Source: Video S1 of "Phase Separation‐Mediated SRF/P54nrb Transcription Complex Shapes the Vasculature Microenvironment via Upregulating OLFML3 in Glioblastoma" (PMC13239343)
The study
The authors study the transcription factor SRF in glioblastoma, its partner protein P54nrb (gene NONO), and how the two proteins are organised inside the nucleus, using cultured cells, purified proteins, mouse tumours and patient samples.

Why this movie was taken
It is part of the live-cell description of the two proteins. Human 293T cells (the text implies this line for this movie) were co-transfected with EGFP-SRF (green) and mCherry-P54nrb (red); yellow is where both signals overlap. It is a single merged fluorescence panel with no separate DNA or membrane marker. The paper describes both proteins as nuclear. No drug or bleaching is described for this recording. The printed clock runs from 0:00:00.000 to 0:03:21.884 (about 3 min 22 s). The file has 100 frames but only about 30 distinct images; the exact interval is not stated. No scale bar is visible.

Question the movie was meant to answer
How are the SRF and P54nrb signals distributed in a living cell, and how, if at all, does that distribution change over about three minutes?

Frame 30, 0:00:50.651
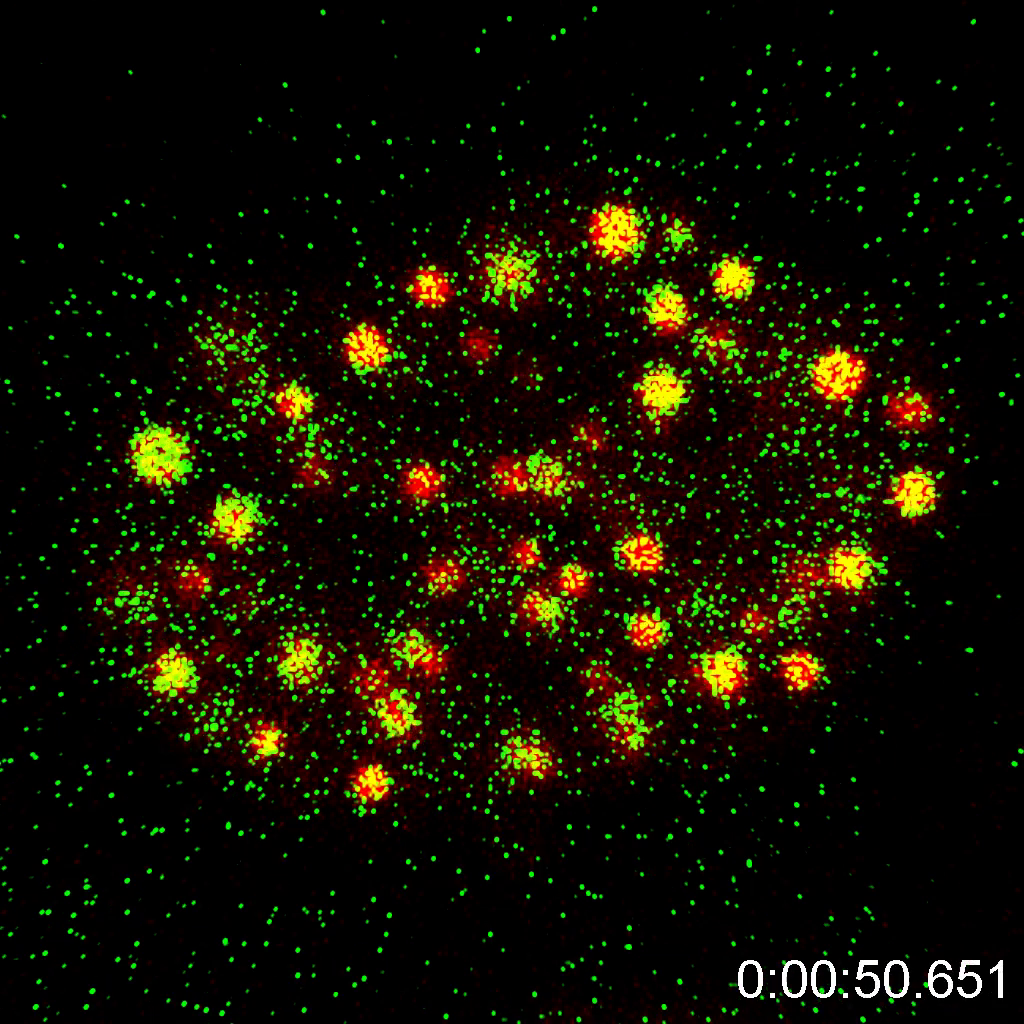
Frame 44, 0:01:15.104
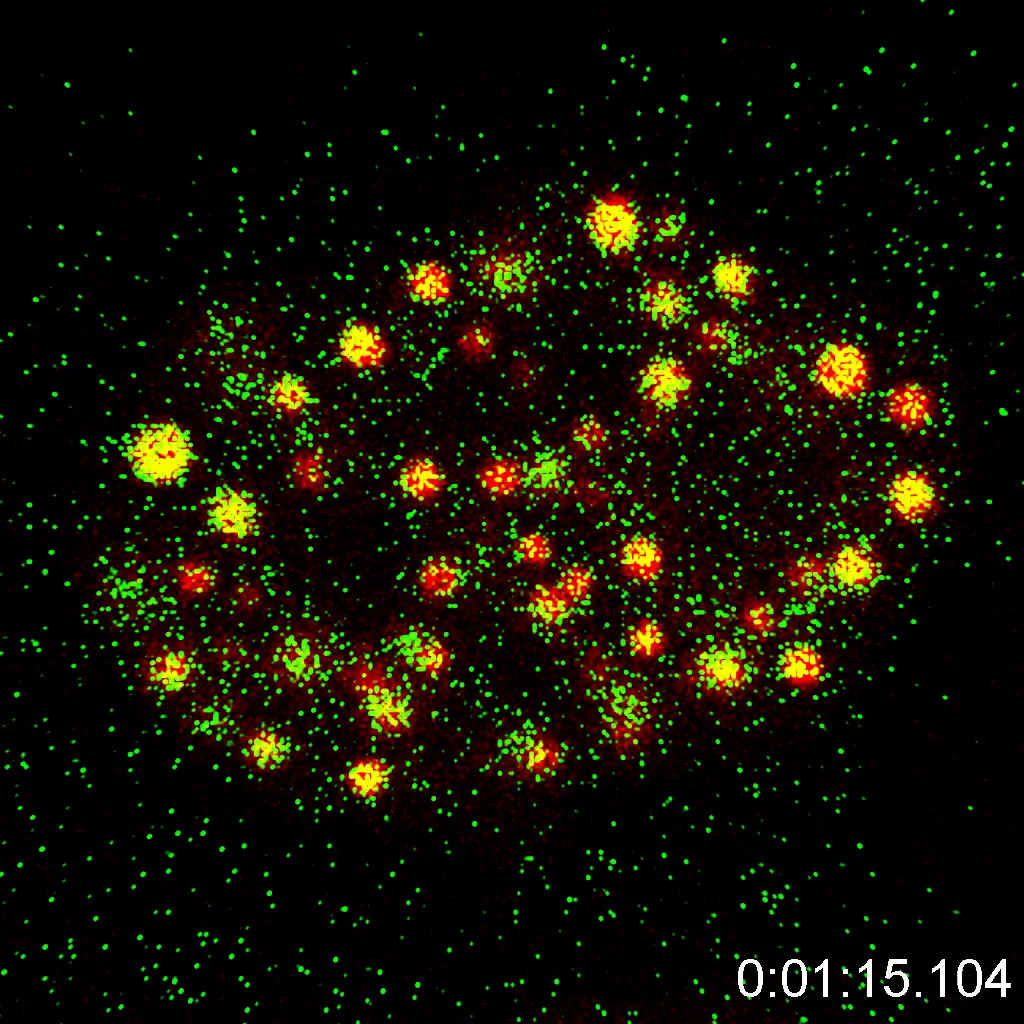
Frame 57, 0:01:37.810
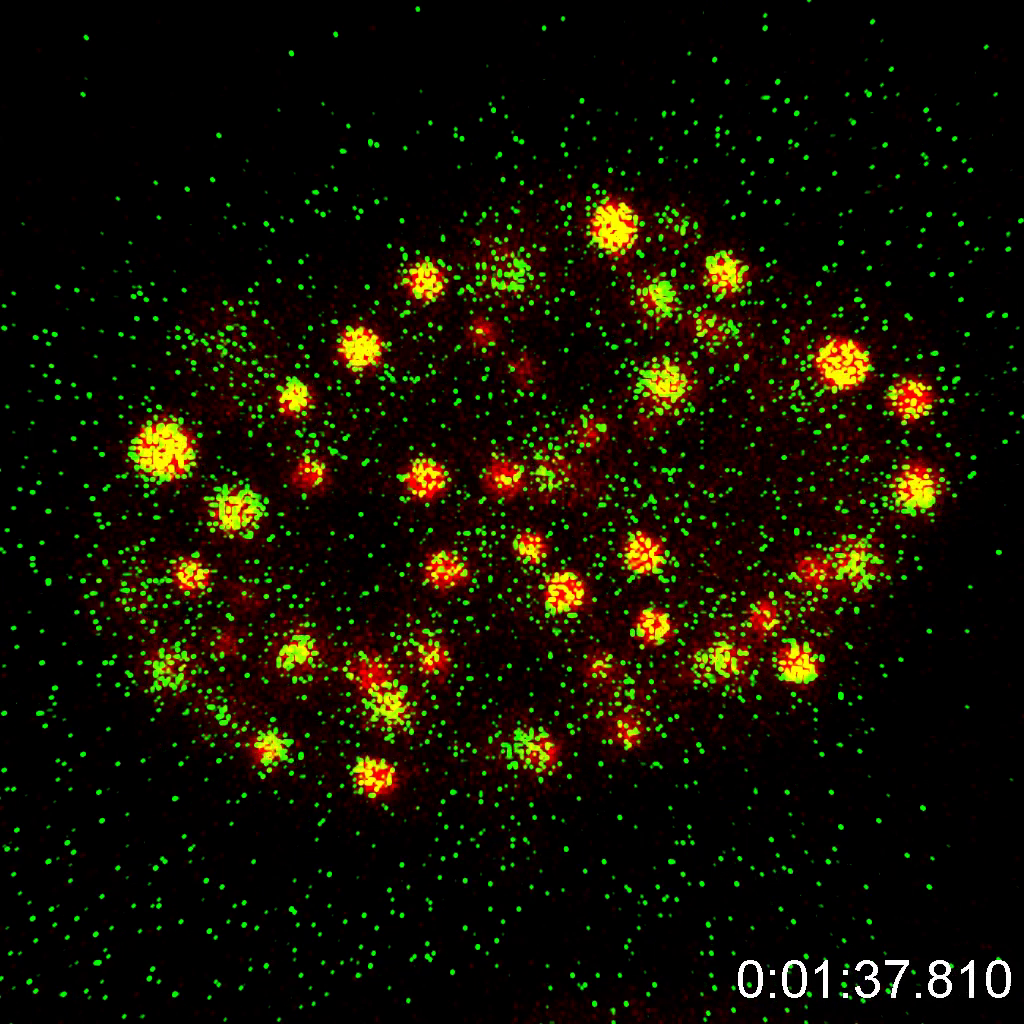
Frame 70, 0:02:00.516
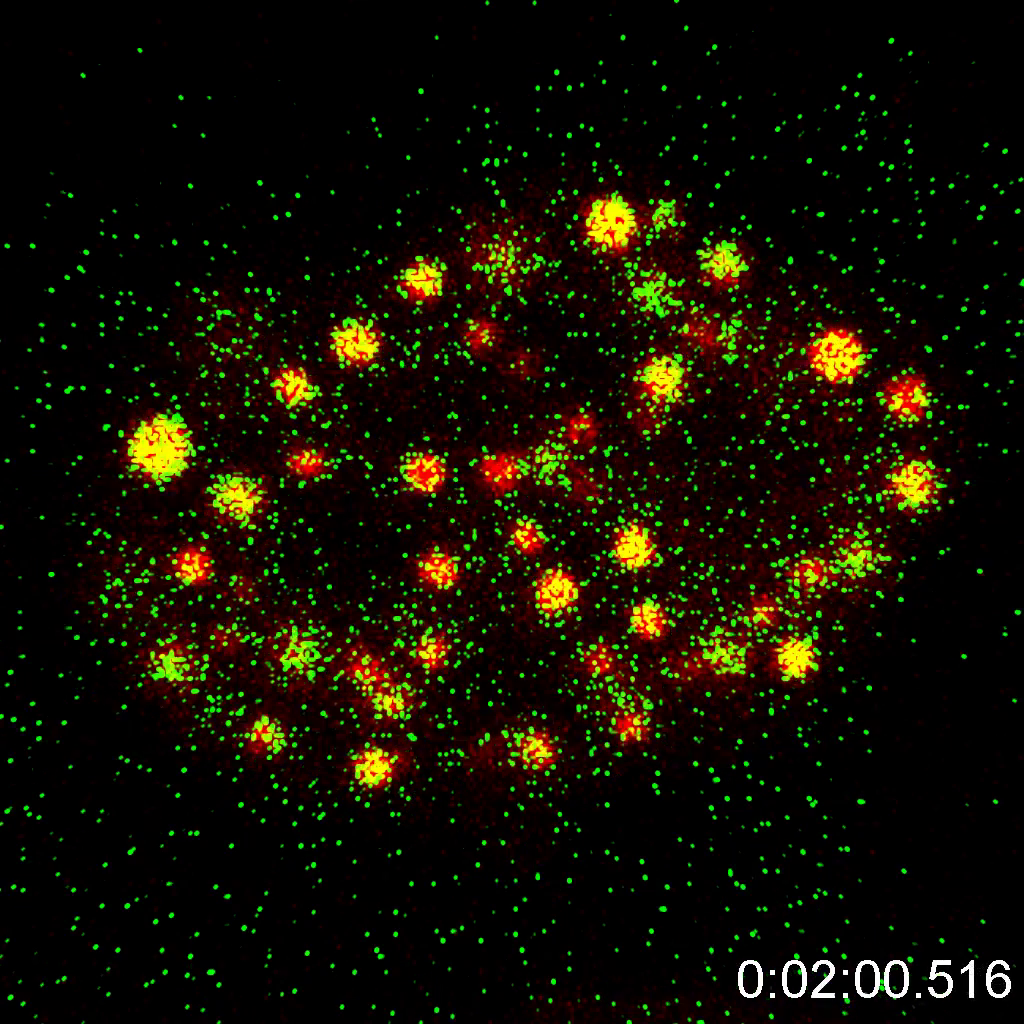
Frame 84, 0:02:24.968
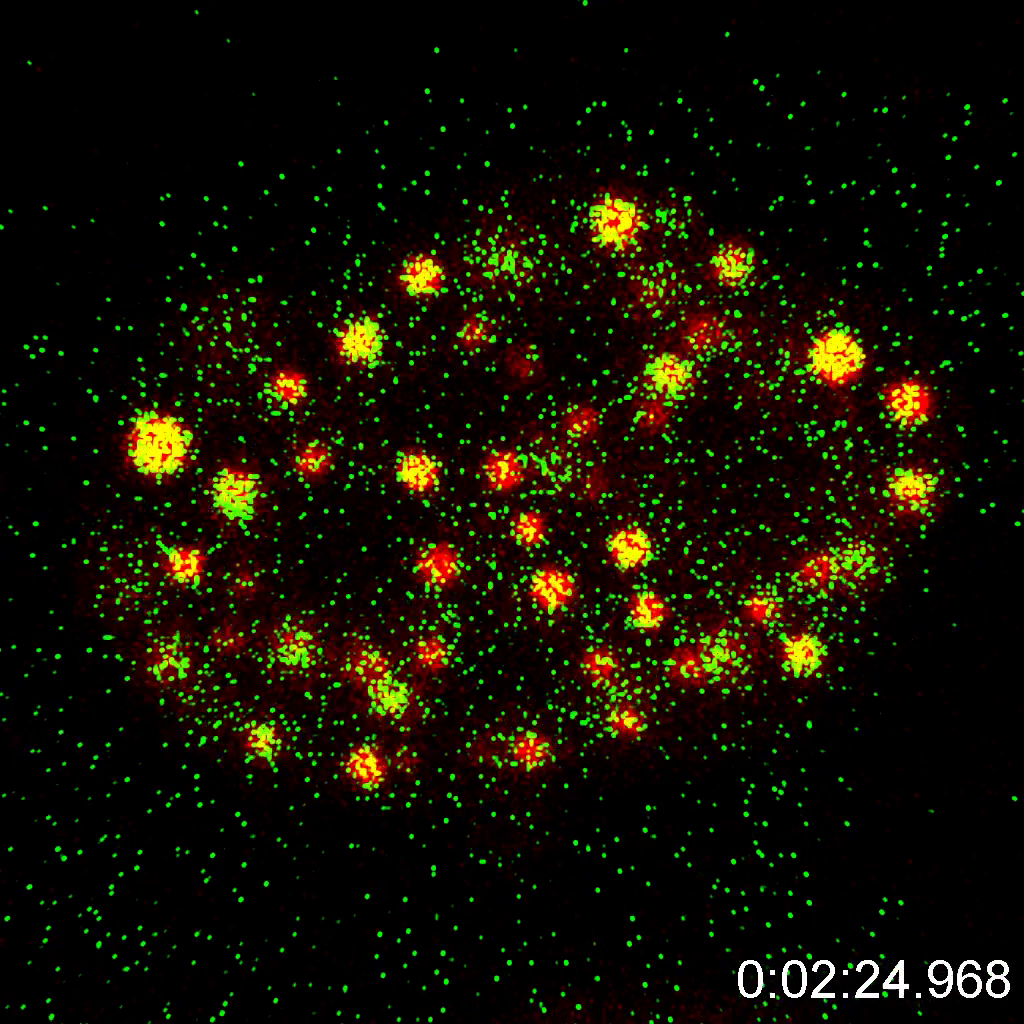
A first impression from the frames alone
Two bodies of apparently different balance approach, touch and become one rounded body. An initially diffuse, SRF-rich body and a smaller P54nrb-rich neighbour touch by about 75 s, form a lopsided body at frame 51 and look round and shared by frame 54. The product lasts to the end. Apparent differences in composition therefore did not stop fusion here, while other close pairs stay apart. The slow approach and fast rounding suggest that encounter or surface contact is limiting, not internal fluidity. Overlap in depth remains possible.

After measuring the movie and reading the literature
Two nuclear droplets merge; colour difference may be depth
In one cell, two protein droplets in the nucleus join into one round droplet, but their apparent difference in make-up is probably mostly a focus effect, and the movie is too slow and too flat to say what limits the merging.

What this movie cannot test comes first: there is no z-stack, no calibration of the focal offset between colours, and only 30 distinct images about 6-7 s apart. Everything below concerns one event in one cell.

Near the nuclear centre a diffuse lower body and a compact upper body stay 40-47 pixels apart, close to 31 pixels by frame 53, and in the next image are one round body that lasts 15 images. I checked whether one body simply slipped out of focus. The product holds about 1.6 times the red signal of the brighter body and lies close to the pair's joint centroid, 14 pixels from that body. It matches the sum at frame 53 (464k against 466k), but the five preceding images average only about 403k against about 490k afterwards, so conservation holds to about 20%, with the later fits biased upwards. Coalescence is the best reading, at about 85%; two bodies stacked in depth remain possible.

The difference in composition is probably mostly a matter of depth, which is inferred. Among 50 tracked bodies, the 12 that fade are green (median green fraction 0.51) and the 14 that brighten are red (0.29), rho -0.85. This suggests axial drift with a colour offset. Against it, the pooled correlation is null, the within-body one is weak, the measures share the red channel, and the lower body breaks the rule. It was greener than its partner in 14 of 15 images, though the gap shrank as it sharpened. The movie therefore does not show that unlike condensates mix, nor that they cannot.

That encounter or surface contact limits fusion is untested. Only the last step is bounded, to under one interval. The approach itself is no larger than the wander of other close pairs, and another pair came within 30 pixels without being scored as merged. One merge was found among 22 close track pairs; a missed one is possible. None of the five other movies repeats it, and only one could.

The paper already claims fusion in this cell (Figure 5B, Video S1), but marks a different pair. There the satellite mostly dims in place and the large body loses red signal, more like loss of focus than fusion, although late, noisy positions do come closer. The central pair is better evidence for the authors' claim. Slow nucleolar coalescence, chromatin-hindered coalescence in simulation and limited fusion of DNA-bound repressor droplets are known. What remains is a measured example and a caution about colour and focus: ordinary, of low interest.

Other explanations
(1) One body left focus while the other sharpened (about 7%): predicts one body's signal and position; product is about 1.6 times the brighter body and 14 px from it. B was still brightening, so this is unlikely, not excluded.
(2) Two bodies stacked in depth without joining (about 8%): mimics a summed signal; 15 round images argue against, but only a z-stack decides.
(3) Genuine composition difference that mixes on fusion (about 30%, compatible with coalescence): B greener in 14 of 15 images, 0.41 v 0.34 even at frame 53; against, the narrowing as B focuses and the field-wide pattern.
(4) Repeated or spliced frames: images repeat, but the merge lies between two distinct images.
(5) Transfer of material from A to B: A does not fade steadily first (171k, 139k, 174k at frames 46-53), unlikely (<3%).
(6) Approach as ordinary wander, not directed: cannot be rejected; the pair's separation change lies within that of other pairs. Another pair (tracks 33/47) reached 30.1 px without being scored as merged, so projected closeness alone is not enough.

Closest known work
Nearest: PMC13239343 (source, opened): general fusion claim in this same cell; a different pair marked, no kinetics or composition.
PMC6879204 (opened at passages): human nucleoli show correlated motion before coalescence; neck growth and rounding take minutes to hours, set by nucleoplasm viscosity. Same kind of event; here a different and smaller body, rounding in under one interval.
PMC8613291 (opened at passages): simulation, chromatin network hinders nucleolar approach and coalescence by an entropic barrier. Same idea as the first reader's; no experiment on these proteins.
PMC7946874 (opened at passages): Hes repressor droplets in Ciona fuse rarely, DNA-binding mutants fuse freely.
PMC9758202 (abstract only): hexanediol and classical FRAP do not by themselves prove phase separation.
Left as new: only measurements on this one unmarked event, and the caution that colour follows focus in this recording.

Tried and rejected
Stored frames as time points: rejected, 30 images only. First fit of the paper's marked pair used wrong start coordinates; redone. Pooled green fraction against red core: null (rho 0.02); against red sharpness, rho -0.45; within-track median -0.23. Splitting by direction of brightness change was chosen after seeing these, so it is exploratory. Ending tracks: several end bright besides track 29; some are tracker breaks on one body (such as 17/22/52), others (such as 21, 25 px from track 42) were not checked by eye, so a missed second merge is possible. A lower-left overlapping red/green pair stayed unresolved in depth. Not run: drift correction, matched-aperture green sum, tracing the early drop in s006 puncta.

